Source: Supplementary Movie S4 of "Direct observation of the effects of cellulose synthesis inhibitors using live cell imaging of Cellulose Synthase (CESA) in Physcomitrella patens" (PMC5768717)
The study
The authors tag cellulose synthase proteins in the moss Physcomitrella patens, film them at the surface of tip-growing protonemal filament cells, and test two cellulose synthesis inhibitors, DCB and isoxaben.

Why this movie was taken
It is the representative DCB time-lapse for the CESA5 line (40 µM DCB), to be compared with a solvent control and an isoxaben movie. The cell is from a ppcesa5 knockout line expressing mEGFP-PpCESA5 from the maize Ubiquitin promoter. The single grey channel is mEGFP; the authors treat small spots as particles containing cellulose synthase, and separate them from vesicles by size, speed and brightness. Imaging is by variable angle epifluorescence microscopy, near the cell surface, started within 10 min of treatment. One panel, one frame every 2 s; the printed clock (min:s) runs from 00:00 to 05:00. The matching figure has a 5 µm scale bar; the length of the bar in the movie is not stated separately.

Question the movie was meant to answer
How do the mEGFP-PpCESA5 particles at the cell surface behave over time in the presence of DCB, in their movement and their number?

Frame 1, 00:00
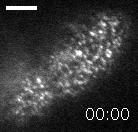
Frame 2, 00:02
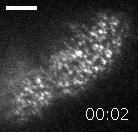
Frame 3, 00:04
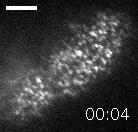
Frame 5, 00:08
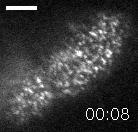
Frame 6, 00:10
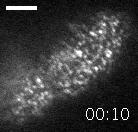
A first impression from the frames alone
Dim and bright CESA5 particles are equally immobile, so the stall already involves the whole trackable population when filming starts. Seen: landmarks and small flank spots hold the same sites from 00:00 to 05:00. The notes' tracking found a median net shift of about 80 nm over 300 s, no larger for dim particles than bright ones, and pattern correlation across 290 s of 0.85 against 0.40 in the solvent control. Known: active complexes are thought to be pushed by polymerization. Inference: if only some complexes were inhibited, a moving dim subclass should remain among the still ones. None stands out, so DCB may have stopped nearly all trackable complexes within the short treatment. Tracking favours long-lived, still spots and only about half the starting particles survive to the end, so a mobile minority could be missed. One cell only, and speeds assume a 5 µm bar.

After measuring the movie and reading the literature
DCB stalls dim and bright CESA5 spots alike
In the one DCB-treated CESA5 moss cell available, almost all trackable cellulose-synthase spots, dim or bright, stay put for five minutes, as the paper's own speed histogram already shows; a few percent of moving spots, or more very dim ones, cannot be ruled out.

What speaks against a complete stall comes first. In this single DCB-treated cell, 11 of 405 one-minute track windows look directed and faster than 130 nm/min. Surrogate movies that keep the still pattern but scramble, displace or invert its fluctuations give 0-10, so a little real movement may remain.

Otherwise the spots hold their places. The pattern at 290 s correlates 0.85 with the start, against 0.40 in the ethanol control, with negligible drift and no repeated frames. The 83 spots followed throughout shift by a median of 83 nm; dim, middle and bright thirds give 79, 83 and 94 nm. In the control, 723 of 1372 windows are directed, and in an untreated cell 314 of 615. Only 12% of control windows fall below 60 nm/min, against 69% under DCB. The stall is present in the first 70 s, with 4 of 103 windows directed.

How small a moving class could be missed? I added artificial movers at control speed. At ordinary brightness even 5% gave 18-24 directed windows in eight runs, clearly above the observed 11. At half brightness, 10% gave 10-19, which includes 11, and 20% gave 19-25. Counting all 11 hits as real, and none as false, allows about 6% ordinary movers or some 20-30% half-brightness ones. So the stall is well supported for ordinary spots in this cell and less so for dim ones. Slow creep is also not excluded for shorter tracks, since 24% of windows show 60-130 nm/min, which mixes noise and motion.

The cause is untested. That polymerization pushes complexes, and that DCB blocks it, is established thinking; this movie has no dose, washout or before-and-after comparison. Brightness is a weak guide to complex size, and control particles also move alike whatever their brightness.

The only other DCB movie opened, CESA8 at 20 µM, shows a less complete stall (6 of 96 windows directed, against 126 of 162 in its control), with a different protein, dose and camera.

The paper already carries the main result. Figure 4d plots DCB speeds from eight time-lapses as one near-zero mode with a thin tail to about 290 nm/min, mean 18±37 against 262±80. Its Methods exclude particles seen for under a minute. A study in Brachypodium and Arabidopsis found slowing of 50% and 35%. A brightness split and a detection limit in one cell are all that is added. The finding is real, ordinary and already in the source.

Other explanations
(1) Small, dim or short-lived mobile minority. For: 11 real hits against 0-10 in surrogates; weak recovery of half-brightness movers; 19% of short tracks fast by slope; thin tail to about 290 nm/min in the paper's histogram. Against: 9 of 11 hits lie in tracks of at least 210 s with net shift 14-271 nm, the other two (465, 607 nm/min) exceed most control speeds; kymographs show only upright streaks on the lines sampled. About 0.35 for a few percent. (2) Graded slowing rather than stopping. For: 24% of windows at 60-130 nm/min. Against: full-length tracks shift 83 nm in 5 min, near 17 nm/min. About 0.15. (3) Tracking bias to still spots. Against: same tracker finds 51-53% directed windows in CESA5 controls, and tracking-free correlation agrees. About 0.05 as main cause. (4) Spots that are not active complexes (blends, autofluorescence). For: a few still bright bodies in S3, no untagged control. Against: only 12% of S3 windows below 60 nm/min. About 0.1. (5) Drift, focus, bleaching, splicing: against; below 0.02.

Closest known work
Nearest: PMC5768717 (opened; the source): same stall and full velocity distribution in 8 time-lapses; differs only in having no brightness split or detection limit. PMC5678151 (opened): GFP-BdCESA3, 5 µM DCB, mean speed down 50% in Brachypodium and about 35% in Arabidopsis, so slowing rather than near-total stall; it cites a standstill in Arabidopsis (DeBolt 2007, not opened) and did not quantify brightness. PMC6161165 (passages opened): CSC speed distributions, no DCB result in the passages read. PMC11641006 (passages opened): moss without CESAs grows normal protonemata; no DCB motility result in the passages read. Left as new: a brightness split and a detection limit for one cell.

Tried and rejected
Drift, bleaching, repeated frames, saturation as causes. A dim-mobile class: rho -0.56 (p=0.024) in 16 tracks of 120-200 s goes against brightness independence, but is not matched in the shorter (rho -0.10, n=27) or longer (0.12, n=100) tracks. Residual space-time correlation: S4 lacks the control's 90-s ring, but at 120 s injected movers change it little, so it does not set the limit. My first limit (11 hits dismissed mainly as link swaps) was replaced by surrogates and 8-fold injections.

